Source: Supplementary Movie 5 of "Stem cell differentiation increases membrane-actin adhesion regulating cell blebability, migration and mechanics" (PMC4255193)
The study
The authors use micropipette suction on single suspended human bone marrow mesenchymal stem cells, either undifferentiated or after 7 days of chondrogenic (TGF-β3) differentiation, to study how the cell membrane is held to the actin cortex beneath it and how the cell deforms.

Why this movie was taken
It is one of five examples of how cells respond to a step suction. The cell was detached with trypsin and held in imaging medium at room temperature; the glass micropipette (inner diameter about 7-8 µm, the only scale guide) enters from the right. The stated protocol is a step negative pressure of 7.7 cm of water (0.755 kPa), with brightfield images every 2 s for 180 s through a 63x objective. Single panel, no fluorescent marker, no printed clock or scale bar. The paper does not say whether this cell is undifferentiated or differentiated, and the moment suction begins is not marked.

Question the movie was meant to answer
How does the part of the cell drawn into the pipette change in length and shape over time under constant suction, and does the membrane at its leading edge stay with the cell body or separate from it?

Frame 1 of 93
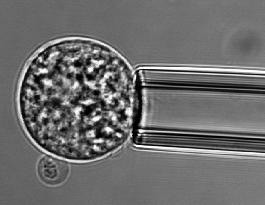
A rounded mesenchymal stem cell, cut from its substrate by trypsin, has lost its stress fibres' anchorage, and in such suspended cells the shape is normally held mainly by the cortex, a thin actin-myosin mesh under the plasma membrane. Linker proteins such as ezrin, radixin and moesin tie membrane to mesh, and myosin II keeps the mesh under tension. Suction will load this composite locally. If the links hold, membrane, cortex and cytoplasm should creep into the pipette together as a viscoelastic body. If they fail, the membrane should peel away and balloon forward as a clear, organelle-free bleb, behind which a new cortex may assemble.

At present the cell is nearly spherical, about 20-22 µm across judged by the pipette bore, with a smooth outline consistent with a cortex under even tension. Organelles and vesicles pack the cytoplasm almost to the edge, so no clear gap separates membrane from cell body, though brightfield cannot show the cortex itself. The cell sits against the pipette mouth with no definite projection inside; the faint curved bands there could be a very short cap or refraction at the glass rim, so suction may or may not have begun. The small round body touching the cell's far lower side holds a few granules and is probably a shed bleb or cell fragment.

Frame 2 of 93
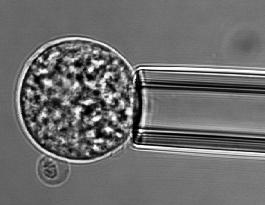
The cell held its shape over this roughly 2 s step. Its outline stays round, its granules keep nearly the same arrangement, and no cell material has clearly advanced into the pipette. The curved bands just inside the mouth look slightly crisper, but this is too small to separate a cap beginning to bulge from refraction at the glass rim.

The lack of movement does not yet measure stiffness, because the start of suction is unmarked. Either the full load has not arrived, or the cortex is resisting it with only a very small elastic bulge. The nearly fixed granule pattern argues against bulk flow of cytoplasm toward the mouth, and no clear, organelle-free bleb has appeared, so there is no sign that the membrane has detached from the cortex.

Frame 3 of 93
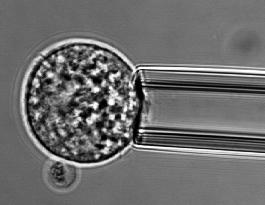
Suction has probably just taken hold, pulling the whole cell onto the pipette mouth. The far edge of the cell moves about 1 µm toward the pipette while the outline stays round and nearly the same size, so this is mostly a rigid shift rather than cortical stretching. The small granular body moves with the cell, which means it is attached or tightly stuck. The stillness one frame earlier therefore more likely reflects missing or incomplete load than a cortex resisting full suction.

At the mouth, the cell front now looks uneven and a faint, short projection may be entering the bore. This could be the first elastic bulge of membrane and cortex together, but it is too short and too blurred by the glass rim to show whether the membrane has separated. The granule pattern is rearranged and the rim halo is broader, probably because the cell tilted or changed height as it seated, so this cannot be read as cytoplasmic flow.

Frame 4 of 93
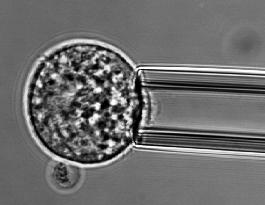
The cell is now yielding at the pipette mouth. A shallow, rounded cap about 2-3 µm deep spans much of the bore, which makes the faint projection of the previous frame more likely to be real cell material. Meanwhile the far edge, the attached granular body and most granules shift roughly half a micrometre toward the pipette, keeping much the same arrangement. The cell body therefore advances nearly as a unit, probably because suction draws the front inward while the rest, still round under cortical tension, follows. Part of this could still be seating against the glass.

Such rapid entry fits the early, largely elastic phase of aspiration, when cortex and membrane bend and stretch before slower creep dominates. The cap's edge shows a dark arc with a fainter one ahead. That could be membrane lifting ahead of the cortex, but out-of-focus fringes near the glass could look the same, so detachment cannot yet be claimed.

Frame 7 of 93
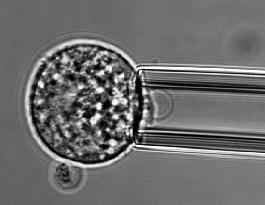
The membrane has now separated locally from the cell body and is inflating into the pipette as a bleb. A clear, rounded, organelle-free dome grows from one part of the cap and reaches about 3 µm beyond the granular edge. The fainter arc ahead of the cap in the previous note was therefore probably the start of this detachment rather than a fringe. Its front advances over all three 2 s steps, the last being the smallest, while the granular cap moves in less than 1 µm and the cell body follows slightly, its granules keeping their pattern.

Suction adds to the cell's internal pressure, and where that load exceeds the hold of ezrin-type linkers, membrane can peel away and fluid cytosol fill the gap. A small cortical tear would look similar. The curved boundary still holding back the organelles is probably the cortex left behind, though unlabelled brightfield cannot identify actin. The slowing may reflect rising membrane tension or limited fluid supply; two slower steps are too few to tell.

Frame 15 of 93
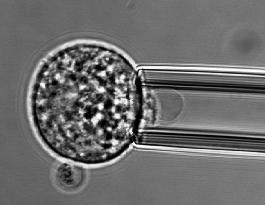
The bleb is still inflating but has passed from fast growth to slow creep, which supports the slowing suspected earlier. Its front advances about 2 µm in roughly 16 s, far slower than when it first detached, and it does not retract. The clear region deepens to about 4 µm and broadens across more of the bore, so the membrane is probably still peeling at its base as well as being pushed forward. Cytosol enters while organelles stay behind the granular boundary, consistent with a retained cortex that lets fluid through.

That boundary itself creeps in by nearly 1 µm, and the far edge follows by less than half a micrometre, with the granules keeping their pattern. Two responses therefore run together: membrane separation, and slow viscoelastic yielding of the body. Rising membrane tension, limited fluid supply or new actin beneath the bleb membrane could each brake the front. In other cells such actin can appear within tens of seconds, but none can be identified here.

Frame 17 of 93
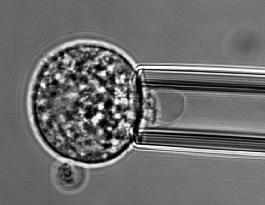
The bleb keeps creeping into the pipette, but only barely. Its front gains about 0.2-0.3 µm over 4 s, in the same direction at both steps, which is probably slower than the average since it detached. The granular boundary, presumed to mark the cortex left behind, hardly moves, so this small gain comes mainly from the bleb lengthening and not from the body advancing behind it.

The bleb's width and the edges of its base stay nearly the same, with part of the cap still outside it. Peeling has therefore slowed or paused sideways, perhaps because the remaining links or the nearby glass wall hold the margin. Cytosol may still be seeping forward against a membrane under rising tension. The front neither retracts nor fills with organelles, so nothing yet shows a new contractile cortex, although a thin actin layer would be invisible here.

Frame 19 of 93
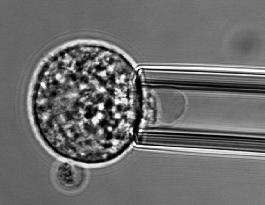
The bleb is still creeping forward under suction, with no stall or retraction. Its front gains roughly another 0.3 µm over 4 s, much like the previous interval, though single steps are near the limit of what can be resolved. The granular boundary and far edge stay almost fixed, and the granules keep their arrangement, so the gain again comes from the detached membrane rather than from the body yielding.

A lipid bilayer tolerates only a few percent of area stretch, so even this small enlargement probably draws on extra membrane, either unfolded from wrinkles or pulled past the bleb's base. No widening of the base is clear, so further peeling is not shown. The slow advance could reflect membrane being supplied against friction from the remaining cortex links, or cytosol seeping through the retained cortex. A thin new actin layer resisting expansion also remains possible, but it is evidently not yet strong enough to pull the front back.

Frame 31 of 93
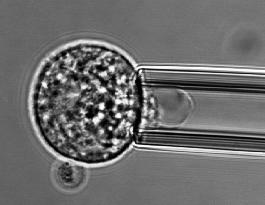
The bleb keeps enlarging under suction at a slow, fairly steady creep, with no retraction. Its front gains about 1 µm over 24 s, somewhat slower on average than before, while the body follows by only about 0.2-0.3 µm and its granules keep their pattern. The bleb also broadens toward the lower pipette wall, so the sideways pause noted earlier did not last. More membrane is therefore being supplied, probably by unfolding or by further peeling at the base. The granular boundary creeps in slightly but still holds organelles back.

At the tip, a second faint arc has become distinct ahead of the first, giving the front a slightly pointed shape. Perhaps a thin new cortex formed beneath the bleb membrane and the membrane is now lifting from it, starting a small secondary bleb. In other cells, blebs can rebuild actin within this time. However, actin is unseen here, and a fold or focus fringe could produce the same double edge, so the arc must separate further to settle this.

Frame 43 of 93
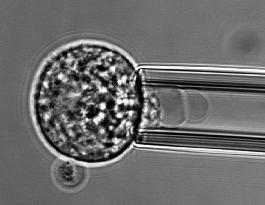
The cell has grown a second bleb from the tip of the first, so the double arc noted earlier was a real separation and not a fold or focus fringe. The membrane's leading edge advances about 3 µm in 24 s, mostly in the first half, then slows to a creep. The new lobe also widens from a narrow point to much of the bore, so membrane is probably peeling sideways as well as moving forward.

The first bleb's former front remains as a thin boundary across the pipette. Its centre flattens and draws back by more than 1 µm, while its edge nearest the lower wall hardly moves. That fits a newly assembled cortex that lost its membrane: fluid crossing it would relieve the pressure that kept it bowed, and elasticity or myosin could pull it back while its rim stays anchored. Actin is unseen here, but in other human mesenchymal stem cells aspirated at the same pressure, LifeAct showed a new cortex forming at the bleb's leading edge before the next bleb started (PMC4769141).

The granular boundary and cell body hardly move, so the lengthening is again membrane detachment rather than whole-cell creep.

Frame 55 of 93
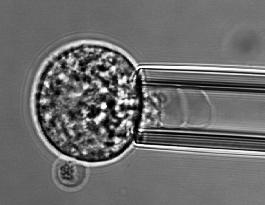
The second bleb is now spreading mainly sideways. It widens until it nearly fills the bore, and its narrow tip becomes a blunt, slightly angular front. That front gains only about 0.6-0.7 µm in 24 s, mostly in the first half, and does not retract. Membrane has probably peeled almost to the rim of the old bleb front, so the glass now limits further widening. Slower membrane supply, or new actin under the membrane, could also brake the advance.

The old front persists as a thin partition, almost stationary after its earlier recoil, with clear cytosol on both sides. That fits an abandoned, permeable cortex no longer carrying much pressure difference, though its composition is unseen.

At the granular boundary, a small round body appears in front of the organelles within a single 2 s step, about 8 s into the interval, and stays there. Such a sudden start suggests that the retained cortex gave way at one spot and let an organelle or vesicle through. A tiny new bleb at another height could look similar. Most organelles remain behind the boundary, and the cell body barely advances, so lengthening is still mostly membrane separation.

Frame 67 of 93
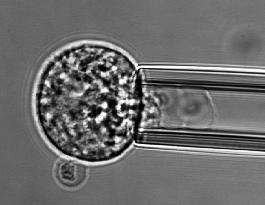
The partition between the two blebs is weakening, and something new has started beside it. About 4-8 s into the interval a small blurred body becomes clear just beyond the partition. Over the following seconds the partition loses its middle and lower-middle span next to this body, while its upper third and its lower margin stay nearly as distinct as before. A gap in an abandoned cortex would look like this, and in other cells the old cortex is broken down once a bleb has a new one (PMC12699424). However, the blurred body overlies the gap, so part of the loss may be masking, and actin remains unseen.

The body grows as the interval proceeds. From about 1-2 µm it reaches 3 µm or more, its dark patch opening into an incomplete ring. It could be a swelling vesicle, or membrane lifting above or below the focal plane and seen face-on. Its place beside the failing partition suggests a link between them, but which came first is uncertain.

The membrane front in focus gains only about 0.3-0.5 µm in 24 s, with no burst as the partition weakens, which supports the earlier idea that it carried little pressure difference. Membrane supply or tension, or new actin at the front, more likely limits the creep. The granular boundary still holds back most organelles, and the cell body scarcely moves.

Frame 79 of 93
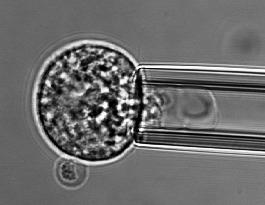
The cell is probably starting another bleb above or below the focal plane. The blurred ring inside the second bleb grows steadily, from roughly 3 to 5 µm across, and it grows in one direction: its edge toward the body stays where the old partition stood, while its leading edge advances about 1.7 µm in 24 s, near 0.07 µm/s. A vesicle drifting out of focus should spread more evenly on all sides. One-sided growth from a fixed base fits membrane peeling from a weak patch near the old bleb junction, although a swelling vesicle held at one side is not excluded.

The second bleb's front, still in focus, meanwhile nears a plateau. It gains only about 0.3-0.5 µm, becoming slightly rounder, and does not retract. Rising membrane tension, limited membrane supply or a thin new actin layer could balance the suction there. If the ring is a new bleb, suction is now feeding the weaker patch while this front holds.

The remaining parts of the partition fade to less than half their earlier contrast and do not reform, which fits slow disassembly of an abandoned cortex more than one sudden tear. The granular boundary and cell body hardly move.

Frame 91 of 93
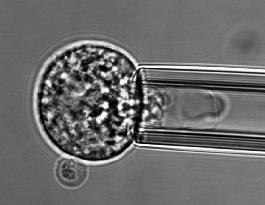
The cell is growing a third bleb, and the widening ring of the previous note was its early stage above or below the focal plane. The ring's edge keeps advancing until it meets the second bleb's front about 8-12 s in, then passes it without a break as a blurred, rounded lobe only about half the bore wide. It takes the cell's leading edge some 2 µm further, mostly in the last 12 s. Its speed rises only modestly, from nearly 0.08 to about 0.12 µm/s, so the earlier plateau belonged to the second front alone: membrane was already advancing at another height.

The second bleb's front stays almost in place as a thin arc. It may have gained a thin cortex strong enough to brake it, with membrane peeling or cortex tearing at a weaker patch, though actin is unseen. Part of the arc may still be membrane, overlapped by a lobe at another height.

The granular boundary and cell body hardly move, so the cell again lengthens by repeated local membrane separation while most organelles stay behind.

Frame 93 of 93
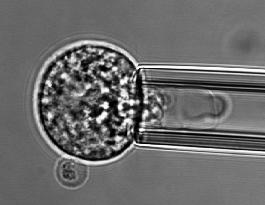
The third bleb is still growing when the recording ends. Its rounded front advances about 0.4-0.6 µm over 4 s, several times faster than the second bleb's late creep and with no sign of a plateau. The second bleb's front stays put as a thin arc crossing the base of the new lobe. That fits membrane leaving a freshly built cortex, or pushing through a weak patch in it, while cytosol fills the new space. Because the lobe is still blurred, part of the arc could instead be membrane at another height, and actin remains unseen.

The granular boundary, granules and cell body do not visibly move in these last seconds, but the body has slowly paid for the blebs: its outline is about 4% narrower than when the cap first entered, roughly the volume now lying in the pipette. Under this suction, then, the cell elongated mostly by successive membrane separations. The first two were fast and then slowed, whereas the third has advanced at a fairly steady, slightly rising pace. Repeated cycles of detachment and cortex rebuilding, which LifeAct has shown in other aspirated human mesenchymal stem cells (PMC4769141), probably underlie this stepwise advance. The membrane front never retracted, so any rebuilt cortex could at most slow the membrane, not pull it back.

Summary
A suspended mesenchymal stem cell is enclosed by a membrane tied to a tense actin cortex, and suction loads that bond at the pipette mouth. Taking frame 1 as 0 s and 2 s per frame (suction onset is unmarked), the cell seated at about 4 s and pushed in a shallow, granular cap by 6 s. By 8-12 s the membrane had detached locally, and organelle-free cytosol was inflating a bleb. This bleb crept forward until about 60 s, when a second bleb began at its tip. The second grew about 3 µm by 84 s, mostly before 72 s, then slowed and widened nearly to the glass. The first bleb's old front, probably an abandoned cortex, drew back by more than 1 µm at its centre and stayed as a partition. From about 116 s its middle was lost, and the rest faded by about 160 s. A third bleb probably began out of focus beside the partition at about 115-120 s, grew steadily, passed the second front at about 166-170 s and was still growing at 184 s. The granular body entered only about 4-5 µm, while the membrane front reached about 17-18 µm. The body outside narrowed by about 4%, roughly matching the volume drawn in.

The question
The aspirated part lengthens in steps: a small, quick entry of the whole cell front, then three membrane blebs, the first two fast at first and then creeping, the third steadier. Its leading edge changes from a shallow cap to a dome, a pointed tip, a blunt plug and finally a narrower lobe. The membrane separates from the cell body and never visibly rejoins it; in the paper's bleb-free example, by contrast, granular cytoplasm fills the aspirated part almost to its front. The movie answers this clearly for length, shape and separation. Frames 5-7 show first detachment, frames 31-43 the second, and frames 85-93 the third passing the front. It answers only partly whether membrane left the cortex or the cortex tore, because actin is unlabelled. One cell of unknown differentiation state cannot show how typical this is, but a later study found blebs in about 85% of such stem cells under similar suction, and successive blebs in about 94% of those (PMC4769141).

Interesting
First, an old bleb front outlasts the membrane's departure: the partition stood for nearly a minute, then lost its middle and faded over roughly 40 s, as the third bleb started beside it. This could be a rebuilt cortex abandoned and disassembled. LifeAct has shown new cortex forming at bleb fronts in aspirated stem cells (PMC4769141), so I am moderately confident; tearing, and masking by the blurred bleb, are possible. Imaging LifeAct with a membrane dye in three dimensions, with and without jasplakinolide to stabilise actin, would test it and show whether partition loss precedes the third bleb.

Second, treating the clear region as a cylinder, the blebs need roughly 15-20% more membrane than the starting sphere, even after allowing for the smaller body, far beyond bilayer stretch. Folds, caveolae or vesicle fusion could supply it. I am fairly sure a reserve is used, but not which. Tether-force measurements, caveolin imaging and blocked exocytosis could separate these.

Third, no bleb's membrane front retracts, although spontaneous blebs in other cells often do within one to two minutes (PMC4632591) and some aspirated chondrocyte blebs also do (PMC4769095). Suction may outweigh myosin, or too little myosin may be recruited at room temperature; I am sure of the observation but not the cause. Releasing suction mid-creep, with or without blebbistatin, and repeating at 37 °C while imaging myosin would distinguish them.

